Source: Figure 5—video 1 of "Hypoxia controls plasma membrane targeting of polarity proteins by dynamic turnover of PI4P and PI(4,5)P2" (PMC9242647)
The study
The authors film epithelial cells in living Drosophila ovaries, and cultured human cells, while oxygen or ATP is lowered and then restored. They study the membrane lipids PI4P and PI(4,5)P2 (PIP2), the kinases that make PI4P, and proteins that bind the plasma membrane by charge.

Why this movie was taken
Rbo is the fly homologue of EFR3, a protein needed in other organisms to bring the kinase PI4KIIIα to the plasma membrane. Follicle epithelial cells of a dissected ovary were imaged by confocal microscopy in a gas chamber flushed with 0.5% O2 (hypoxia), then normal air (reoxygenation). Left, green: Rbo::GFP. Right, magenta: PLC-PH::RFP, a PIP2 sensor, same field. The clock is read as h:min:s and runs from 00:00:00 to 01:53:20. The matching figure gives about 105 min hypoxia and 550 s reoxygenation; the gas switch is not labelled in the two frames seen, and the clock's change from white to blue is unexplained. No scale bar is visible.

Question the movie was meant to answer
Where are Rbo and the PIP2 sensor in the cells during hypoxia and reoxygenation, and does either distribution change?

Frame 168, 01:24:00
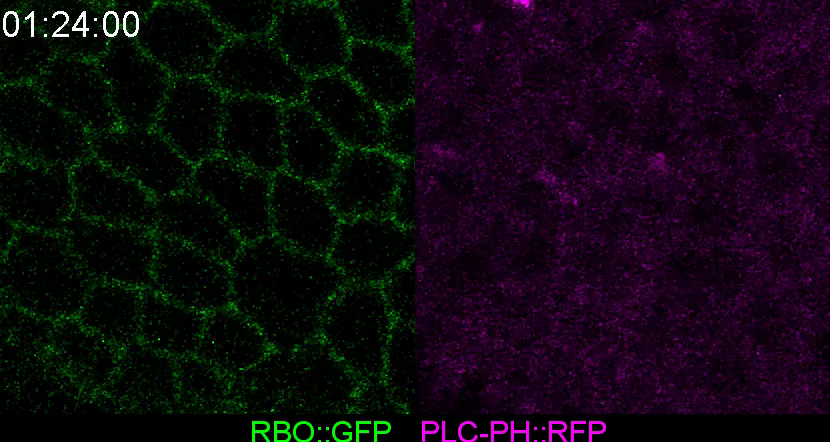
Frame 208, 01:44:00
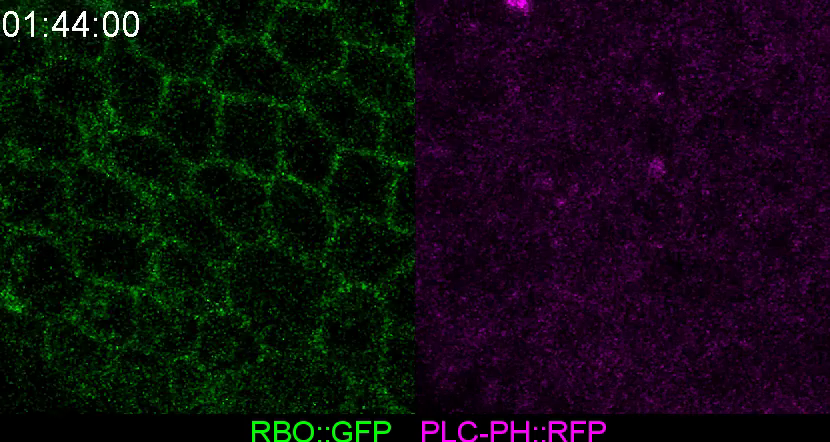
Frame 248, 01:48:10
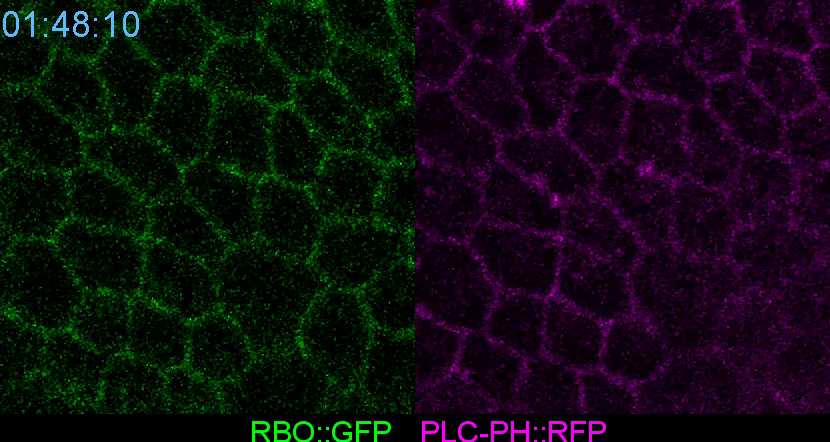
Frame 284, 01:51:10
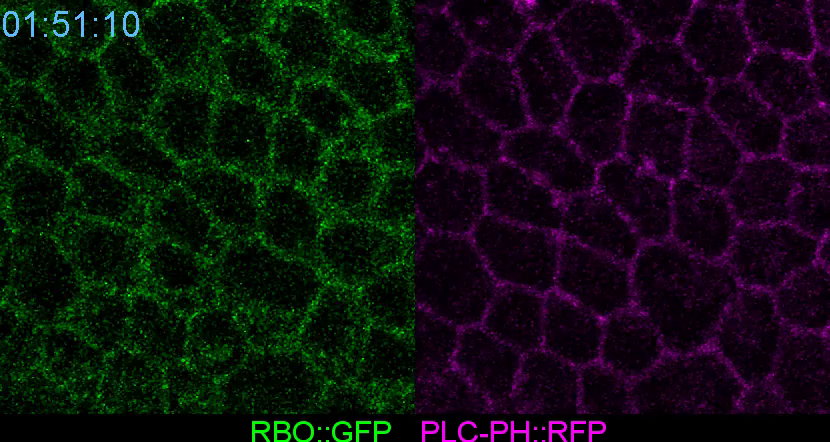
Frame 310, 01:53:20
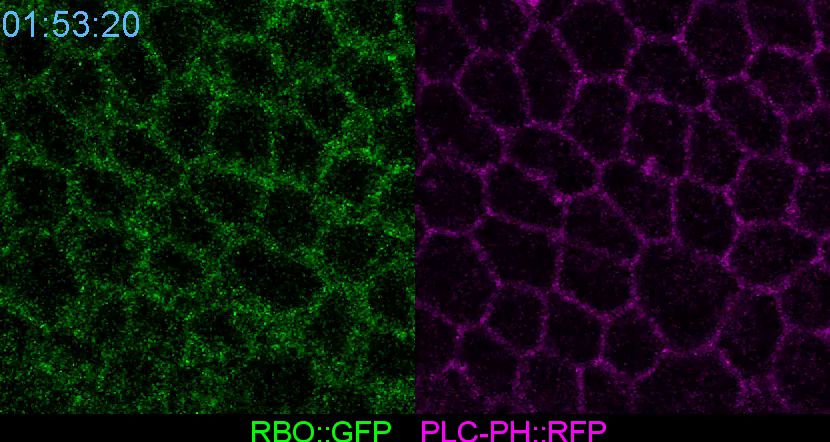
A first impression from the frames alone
Second GFP rise builds a cytoplasmic pool after PIP2 has largely recovered. Seen: from about 01:49 the GFP channel brightens again. By 01:51 to 01:53 it fills the cytoplasm around dark centres while PLC-PH outlines stay crisp, so defocus is unlikely. Border signal does not fall, so Rbo is not simply leaving the membrane. Unlike the first rise, this one spares nuclei, and these cells began the movie with dark cytoplasm. Inference: candidates are GFP maturing on Rbo made during hypoxia, flavin oxidation overshooting baseline, Rbo on internal membranes, or a response to the denser imaging after the switch (clock steps change from 1 min to 10 s). The plateau after about 01:52 argues for a finite pool or a new redox state.

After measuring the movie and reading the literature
Green cytoplasmic glow appears after oxygen returns
In one movie, about four to five minutes after oxygen-starved fly ovary cells get air back, a green glow fills their cytoplasm but not their nuclei; whether it is the tagged protein or the cells' own fluorescence was not tested.

What cannot be tested comes first: these files contain no untagged tissue, no second Rbo::GFP movie and no slow imaging after air. The cause therefore stays open, and every claim concerns one movie.

Rbo, the fly EFR3, anchors the lipid kinase PI4KIIIalpha at the plasma membrane. The paper uses this movie to say that Rbo stays there through hypoxia and air. The first reader noticed green filling the cytoplasm late in reoxygenation.

The event is real in the pixels. Between 1:48:50 and the end, cytoplasmic green goes from 21 to 43 display units, nuclear areas from 11 to 12.5, borders from 36 to 43. It occurs in 33 of 36 regions, with a median half-time of 320 s after 1:44. The masks favour this contrast, but the unselected field median also rises, 15 to 24. Flat nuclear areas and falling cytoplasmic PLC-PH speak against gain and bleed-through. A small focal shift is not excluded: image correlation across the rise is 0.82.

The rise follows PIP2 recovery by about 140 s, with weak regional correlation (0.41). An earlier, more diffuse rise begins at 1:43-1:44 and has unrelated amplitude. Zero of five other movies shows an equal second rise; Lgl::GFP creeps up by 6-10% and P4Mx2::GFP falls. Those reporters are brighter and could hide a faint signal.

Identity is inference. Membrane Rbo is not visibly spent, so simple transfer is unlikely. Late GFP maturation would need a large dark pool made while ATP is low, and HEK GFP stays flat. Oxidised flavin has the right colour, place and oxygen response, and follicle ATP recovers within minutes of air. Against flavin, the late glow clearly exceeds the starting level, an uncoupler raised cortical flavin only 23%, normoxic rbo-RNAi cells look dark, and simple re-oxidation should not wait four minutes. I put autofluorescence at about 45% and real cytoplasmic Rbo at about 20%.

The paper prints the bright cytoplasm in Figure 5-figure supplement 1A without comment and calls Rbo exclusively membrane-bound. Its index rises slightly at the end; my membrane-to-interior ratio falls from 3.0 to 1.9. Masks thresholded at the ROI mean might explain that; I did not test it. Persistence of border Rbo through hypoxia stands. The movie alone does not show exclusive membrane signal in air after hypoxia, nor that the new signal is Rbo.

The deciding test is untagged or rbo-RNAi tissue under the same settings.

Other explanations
1. Real cytoplasmic or internal-membrane Rbo::GFP (new synthesis, release, or stock from out of plane), about 20%. For: location; late signal far above t=0. Against: border does not fall, and total GFP rises by about half in about 4 min. The border value includes spill from bright cytoplasm, so a small border loss could be masked.
2. GFP chromophore maturing late on Rbo made in hypoxia, about 12%. For: needs oxygen; plateau fits a finite pool. Against: needs a large dark pool made while ATP is low; delayed sigmoid onset; HEK free GFP stays flat, but that is another cell type with long-matured GFP.
3. Light-induced change from denser imaging (1 min to 10 s), about 10%. Needed test, 1 min imaging after air, does not exist. Against: no such rise in the other movies with 10 s or similar steps, though settings may differ. The first rise starts at 1:43-1:44, before the 10 s steps, but this says nothing about the second.
4. Focal or cell-shape change, about 10%. For: dark centres look smaller late; correlation 0.82 across the rise. Against: crisp PLC-PH outlines, and no earlier frame shows such bright cytoplasm.
5. Pure gain or offset change, red bleed-through, saturation, about 3%: against these, flat nuclear area, falling cytoplasmic PLC-PH, no saturated pixels.

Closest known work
PMC9242647 (source, opened): nearest; the same experiment and a frame of the effect are printed, undescribed. New here: timing, compartment and count.
PMC6125806 (opened): nearest for the leading explanation. Confocal green flavoprotein fluorescence in mouse cortex falls in hypoxia; cyanide about -35%, FCCP about +23%. Same: excitation, emission, oxygen dependence. Different: tissue; no delayed rise after reoxygenation in the part read.
PMC5916474 (passages): reversible flavin loss from complex I in brain ischaemia; biochemical, no such imaging in the passages read.
PMC10733979 (passages): review of NADH/FAD imaging; principle only.
Not opened, search abstracts only: PMC11661448 and PMC8523714 (EFR3, PI4KA, palmitoylation), PMC10623331 (GFP needs oxygen).
Eight title-and-abstract searches found no report of EFR3/Rbo entering the cytoplasm after reoxygenation; that is a limited search.

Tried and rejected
Whole-movie watershed profiles: the segmentation channel changes and late frames are over-segmented (80-95 regions), so they serve only as support. Pure gain, bleed-through, saturation: rejected. Tight coupling to PIP2 recovery: only rho 0.41, perhaps a shared left-right gradient. First and second rise as one process: amplitudes uncorrelated (rho 0.02). The reader's contrast 'first rise fills nuclei, second spares them' is partly true: first rise is +12 cytoplasm, +8 nuclear area. The first rise starting before 10 s imaging argues against light for the first rise only.

